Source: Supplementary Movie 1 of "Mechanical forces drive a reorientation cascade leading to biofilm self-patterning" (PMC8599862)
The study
The authors grow biofilms of the rod-shaped bacterium Vibrio cholerae between glass and an agarose gel, image them at single-cell resolution, and ask how the position and orientation of cells develop as the community grows, using mutants, simulations and theory alongside the imaging.

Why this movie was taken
It is the basic time-lapse of the main strain, called WT*. This strain constitutively makes biofilm (vpvC W240R, high c-di-GMP) and lacks the cell-to-cell adhesion protein RbmA, but still makes exopolysaccharide and the surface adhesion proteins Bap1 and RbmC. Green is mNeonGreen made constitutively by all cells, so it shows cell bodies and is not an activity reporter. Biofilm-dwelling cells are non-motile. Single panel: one confocal (spinning disk) cross-section of the basal plane, the layer at the glass; cells higher up are not shown. Growth in M9 medium at 30 °C. Imaging began immediately after seeding the founder cell and lasts 20 h; the methods give one image every 30 min. No clock is printed. Scale bar 10 µm.

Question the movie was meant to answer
How are cells in the basal plane arranged and oriented over time as a biofilm grows from a founder cell?

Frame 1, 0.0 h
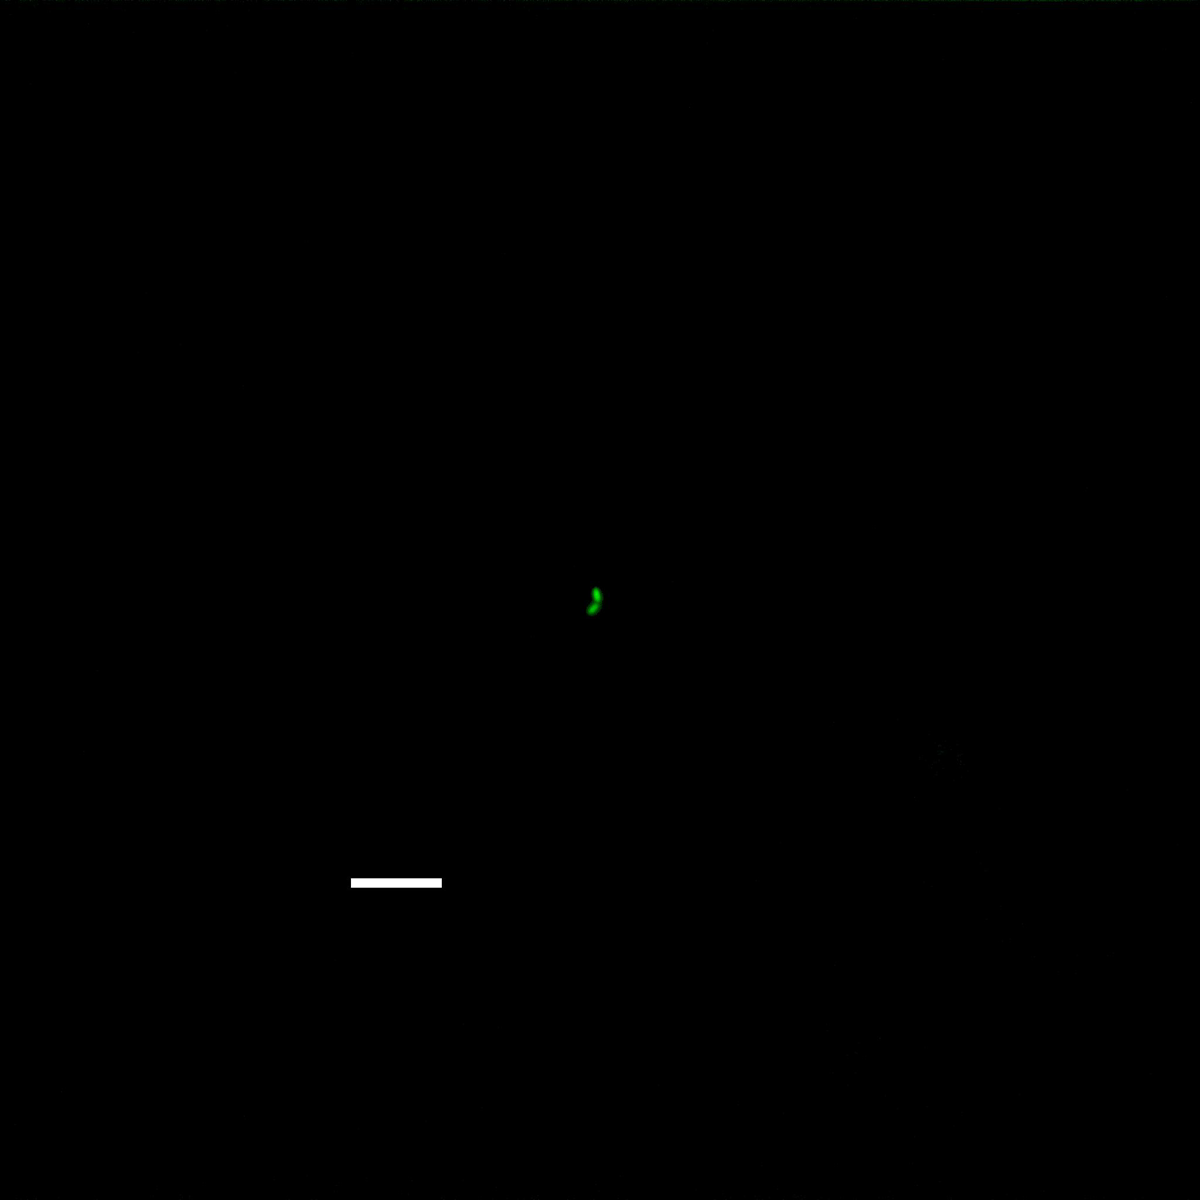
A *Vibrio cholerae* biofilm starts from one rod that attaches to the glass, then elongates and divides, with its daughters staying in place because they are non-motile and held by secreted matrix. In this strain, high c-di-GMP keeps matrix production on. Exopolysaccharide surrounds the cells, and Bap1 and RbmC stick cells and matrix to the glass and probably to the gel above. Without RbmA, neighbours are not directly tethered, so their arrangement should depend mostly on growth, crowding, surface adhesion and confinement by the agarose. Each rod grows along its own axis and so pushes on its neighbours in a set direction. The experiment asks whether those pushes, resisted by adhesion and gel, leave the basal cells disordered, aligned in patches or organised across the whole colony, and whether they stay flat or tip upright.

At present the founder lies flat on the glass, its long axis in the imaging plane. Two mNeonGreen-filled lobes, together about 3 µm long, meet at a dimmer, narrowed junction, so the founder is probably late in division or has just divided. The lobes meet at an angle, which could reflect bending at the division site or the natural curvature of the species. With no neighbours in view, crowding cannot yet be orienting these cells.

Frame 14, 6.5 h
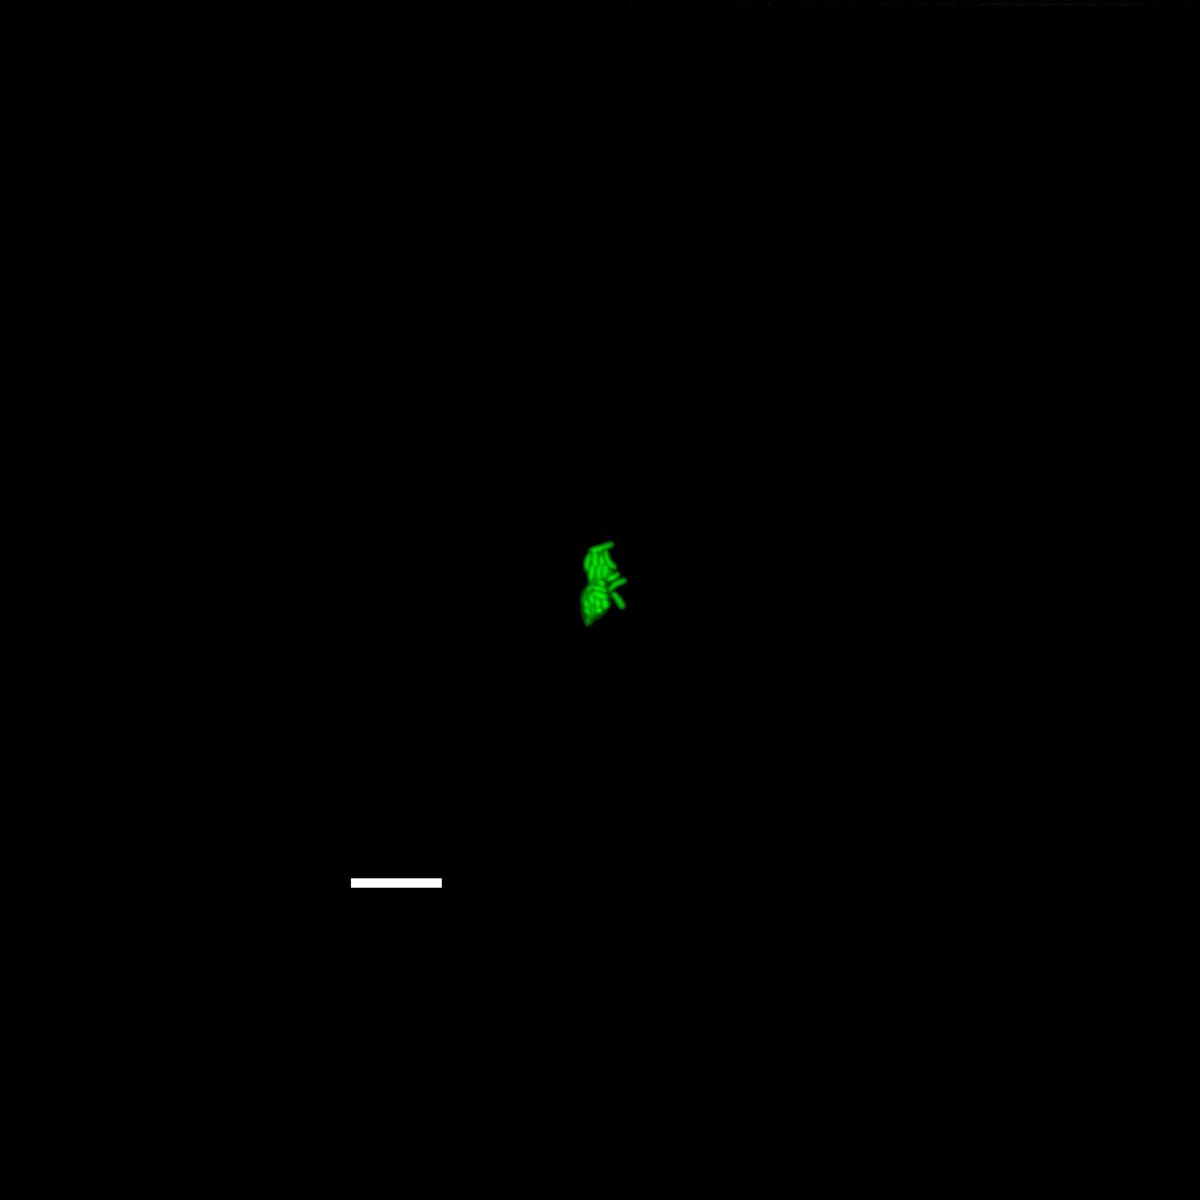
The founder's progeny have become a small, lopsided colony, in which growth pressure is relieved where cells can break out along the glass. Early daughters did not form a chain: by 1 h they already overlapped side by side, and by 3 h they made a compact spindle. Blurred signal around this cluster suggests some cells are tilted or stacked above the basal plane, probably because adhesion and gel resist sideways spreading.

The first escape was a single cell: by 3.5 h one flat, sharply focused rod lay beyond one end of the spindle, and by 4 h it was about 3 µm long. By 4.5 h about five rods lay there, more than one division could supply, so others probably followed from the cluster. The opposite tip hardly moved after 3 h, consistent with local anchoring. By 6.5 h more rods splay from one flank. About 25 basal cells are visible, implying a doubling time of at most about 1.8 h if cells lie uncounted above.

Alignment is only local. The outgrowth contains parallel rods capped by a crosswise cell, whereas the older cluster mixes directions and includes short profiles, possibly tilted cells. No colony-wide orientation exists yet.

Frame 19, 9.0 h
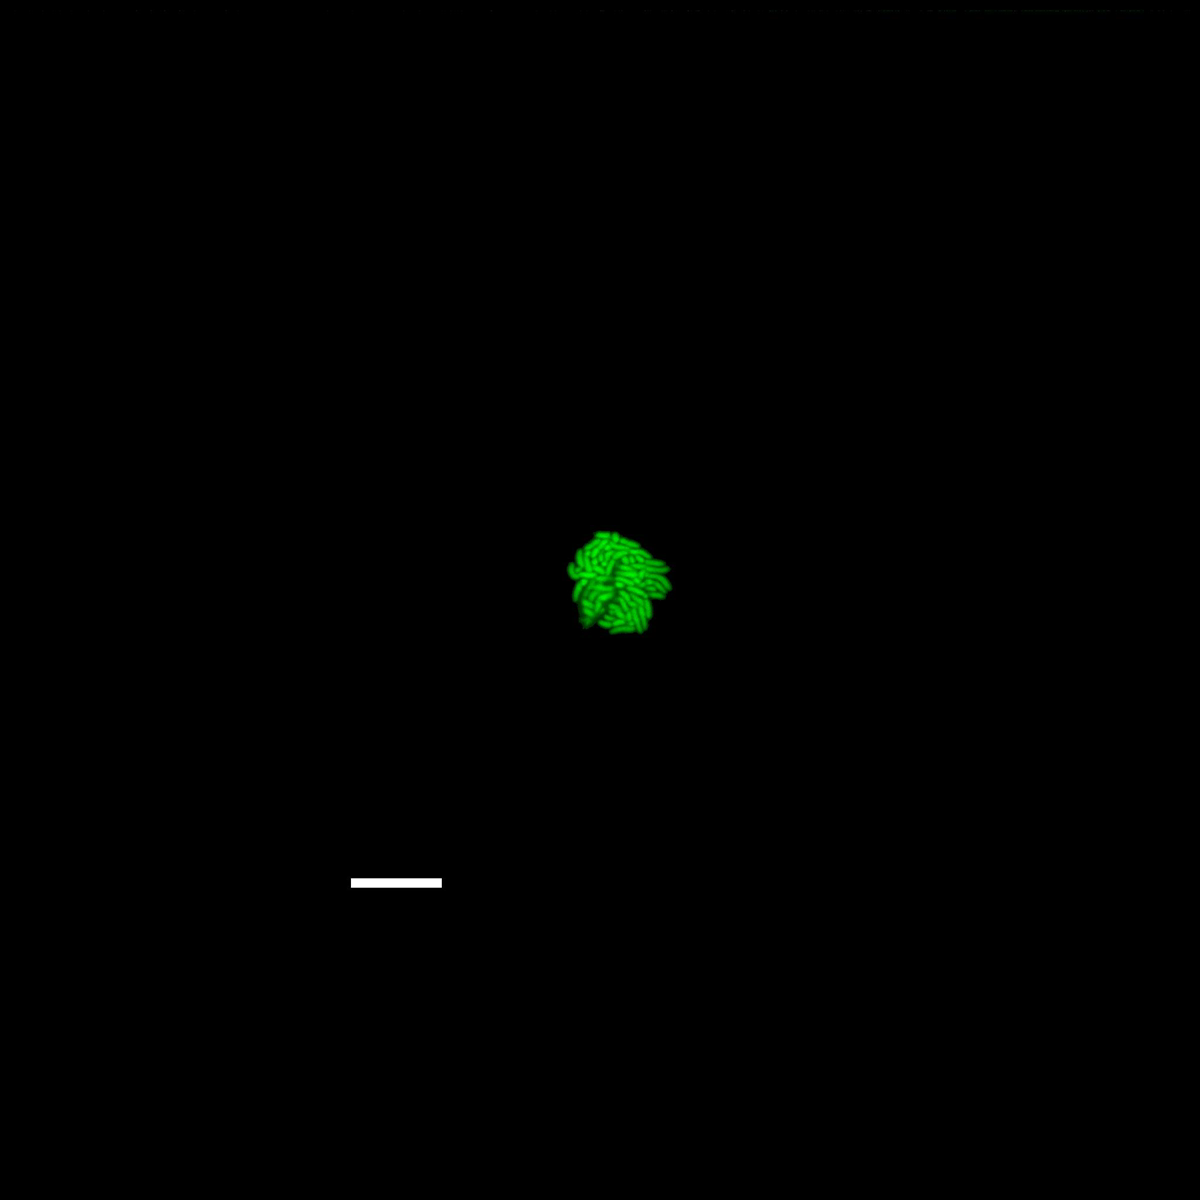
The colony is turning from a lopsided cluster into a nearly round sheet, about 11 µm across, because the cells that broke out along one flank kept elongating and dividing on open glass. The lone splayed rod lengthened by 7 h, and by 7.5 h several rods lay there, more than one division could supply, so others probably moved out from the older cluster or down from above it. Separate fans then widened and merged, closing most of the notches between them. Basal cells rose from about 25 to roughly 90, faster than the earlier average, which also fits extra cells entering this plane.

A second breakout began by 8 h on the opposite flank, beside the old tip, where a few rods now push outward. The tip itself has barely moved and stays blurred, supporting local anchoring. Dim seams between patches may hold tilted cells or gaps beneath overlying cells.

Neighbouring rods align side by side, probably through growth and steric contact. Many on the first breakout flank point outward, but others lie along the rim, so order remains patchy.

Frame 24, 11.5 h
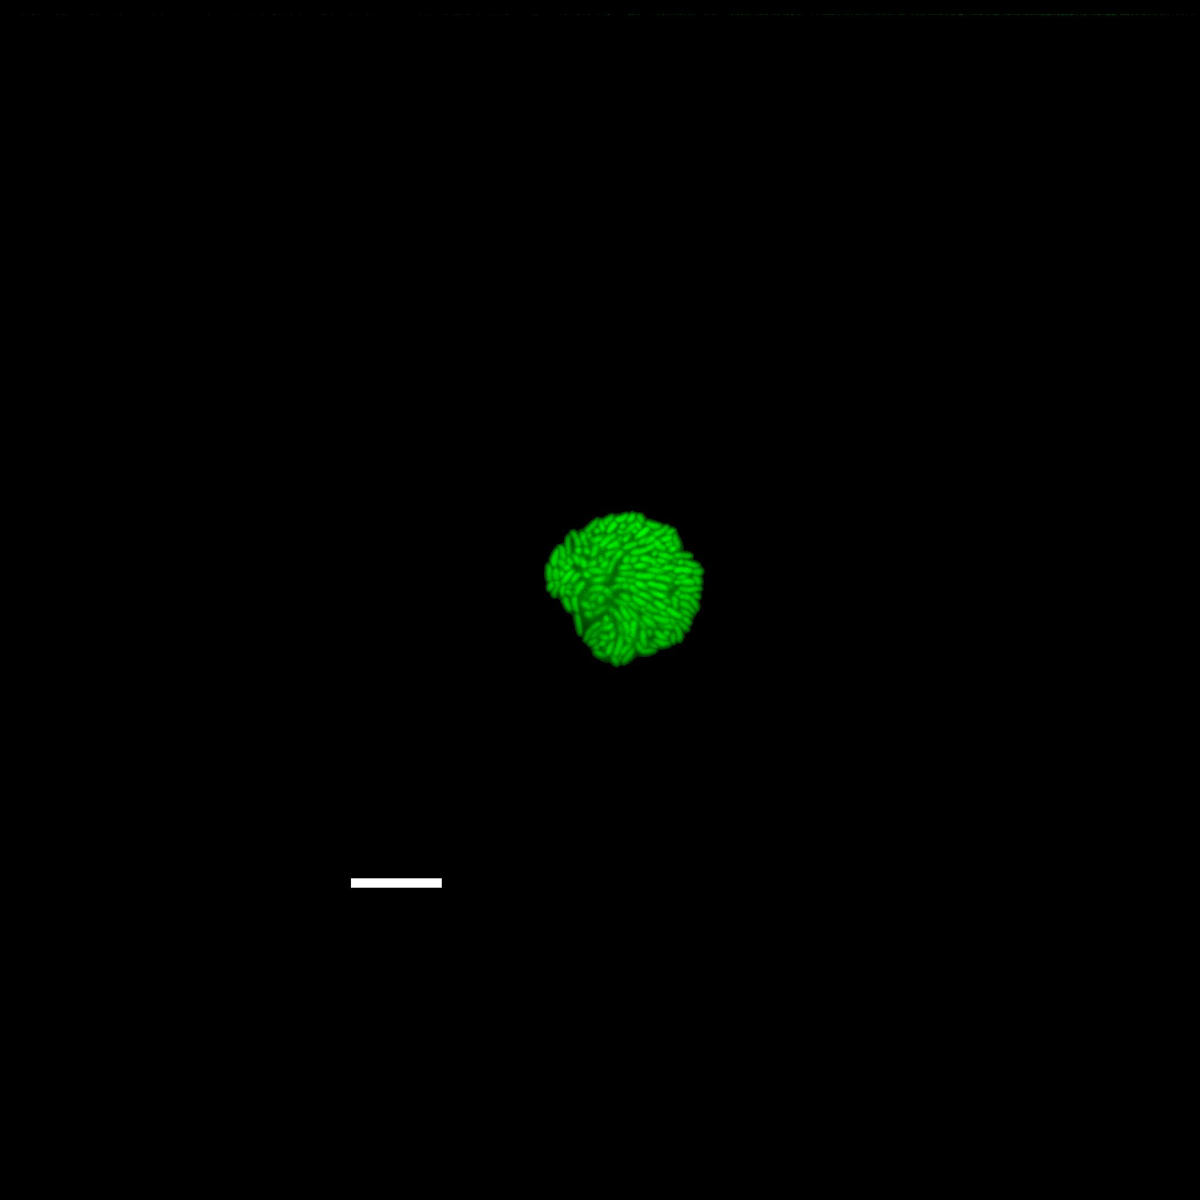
The basal sheet is beginning to organise around the original cluster, with growth driving rods outward from an interior that hardly moves. The colony widened from about 11 to 17 µm, and its area grew 2.3-fold. The views at 10.5 and 11 h differ slightly, with about 3% more area at 11 h, so they were probably taken close together; they do not show a growth pause.

The open-glass flank is now a broad fan of rods pointing outward from the dim core, replacing several smaller patches. Cells near the core drift by only about 0.05 µm per hour, whereas the rim moves at nearly 2. If inner cells are tilted or pinned by adhesion, they expand little in the plane while flat cells outside keep growing; that mismatch would stretch the sheet radially and probably turn rods outward.

Order is still incomplete. The few rods that had pushed out beside the old tip have multiplied into a lobe, with many rods lying along its rim. On the tip's other side, a rod splayed out by 10 h, neighbours enclosed a small gap, and cells filled it by 11.5 h. The blurred tip is now flanked by these outgrowths, again consistent with anchoring.

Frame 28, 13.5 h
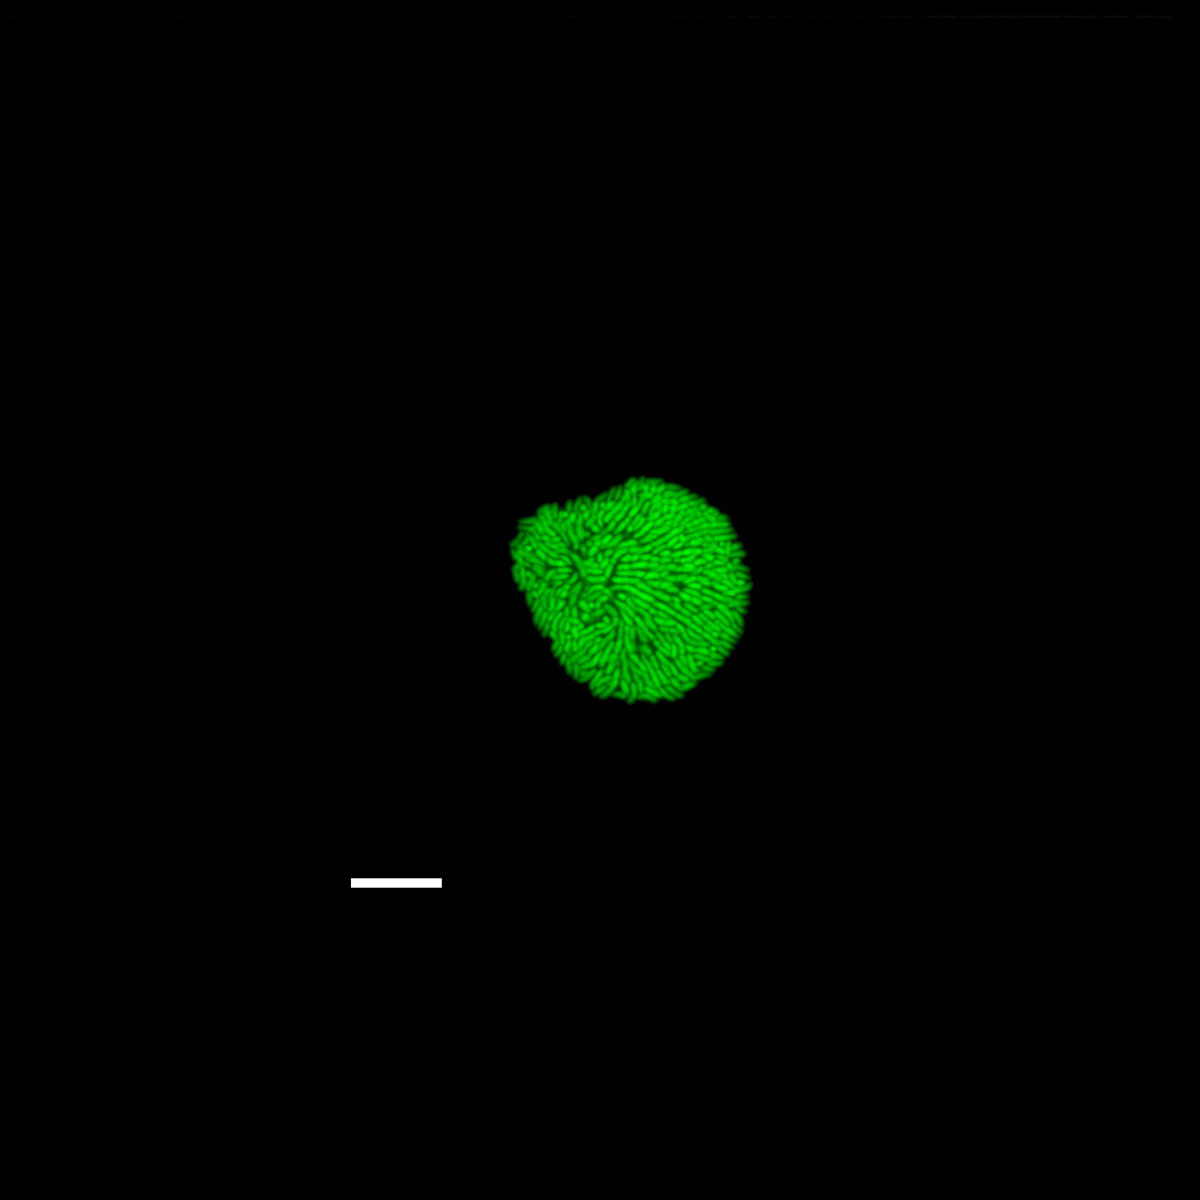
The biofilm now has a colony-wide radial pattern, laid down behind a fast-moving edge. The basal sheet widened from about 17 to 26 µm and its area grew 2.3-fold in two hours, so expansion has not slowed. Nearly all movement is in a narrow outer band: the outermost rods travel at 2–2.7 µm per hour, while those more than about 3.5 µm behind the rim drift at 0.2 or less. Such a band would need to double in about an hour to supply the new area, so rim cells may be growing fast or cells may be entering from above.

That steep change in speed stretches the band radially and probably turns its rods. The outermost micron has almost no radial bias, whereas rods 2–3 µm behind it are clearly radial. Rods that lay along the rim of the lobe beside the old tip now mostly point outward, fanning from a second centre joined to the first. By 12.5 h outgrowths had filled the notches and buried the tip.

The core's dim seams and short profiles hold their positions, as does a dim spot in the main fan after 12.5 h. Because its neighbours stop too, it needs no special anchor.

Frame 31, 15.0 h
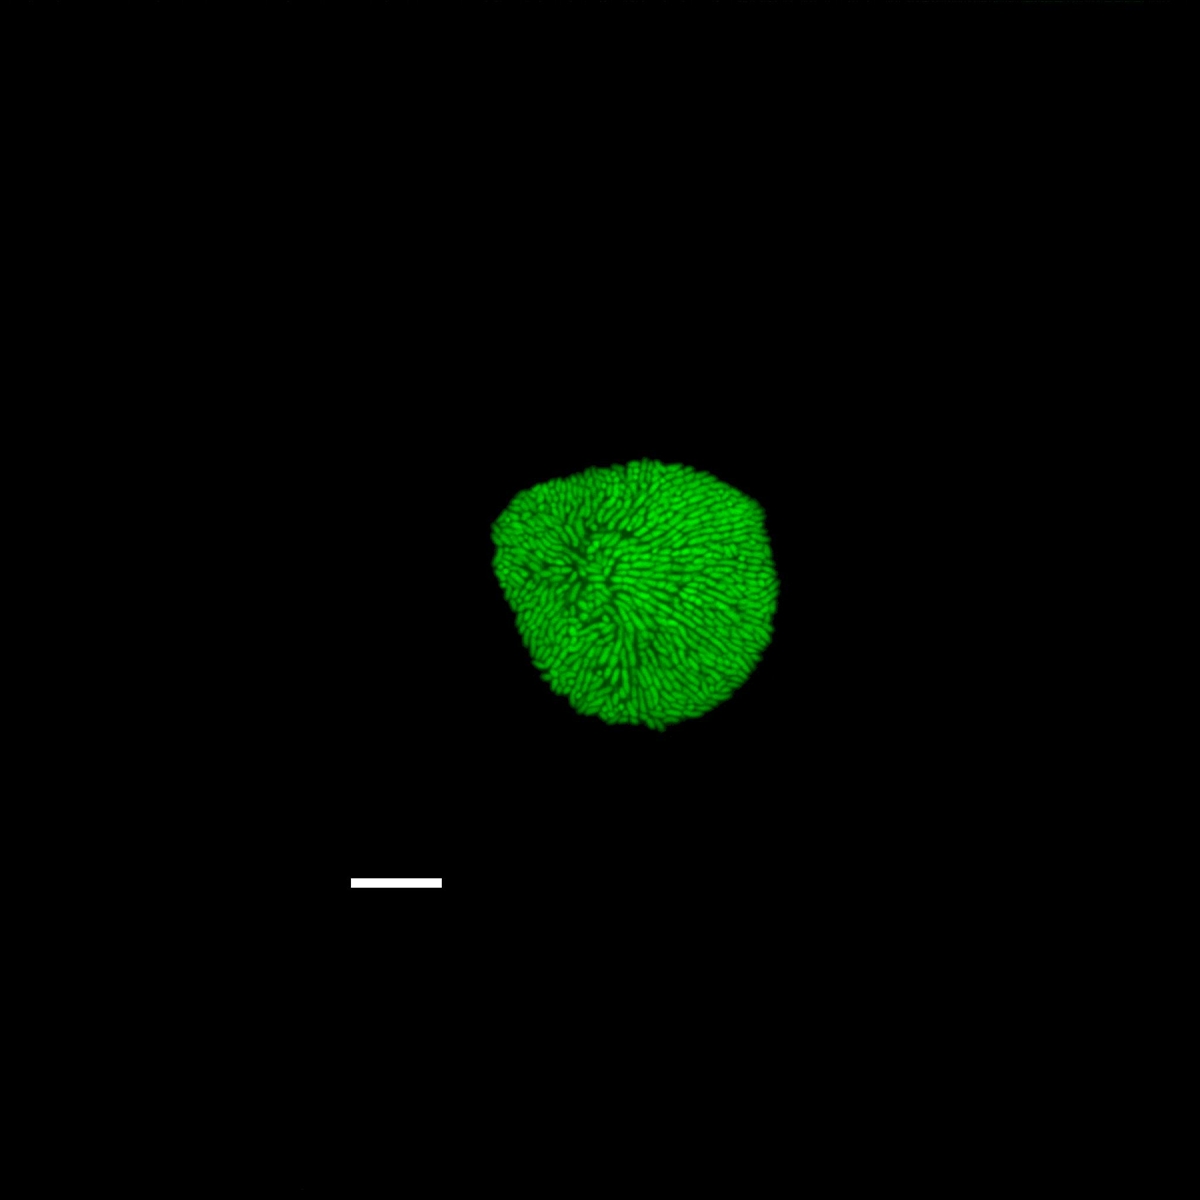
The biofilm keeps its radial order while its spread along the glass slows sharply. The basal sheet widened from about 26 to 32 µm, but its area grew by roughly 22%, 12% and then 7% in successive half hours, and the rim slowed from about 2.6 to 1.1 µm per hour. Nutrient depletion could be slowing growth. Alternatively, drag from Bap1/RbmC adhesion or gel resistance could be diverting growth into the unseen layers above. Notches now make many files look beaded, but the spacing between notches has hardly changed, so the frames do not establish that cells have shortened.

The core barely moves, and long files of rods still run outward from it, while the outer few micrometres account for most of the expansion. The second fan has widened and the shallow notch between the lobes has nearly filled, leaving one continuous radial sheet around an off-centre core. A small crosswise patch persists near the rim of the main fan.

The dim spot farther out in that fan has narrowed and become less dark but remains in exactly the same place, as expected of an interior that no longer slides. It could be a small gap or a few tilted cells.

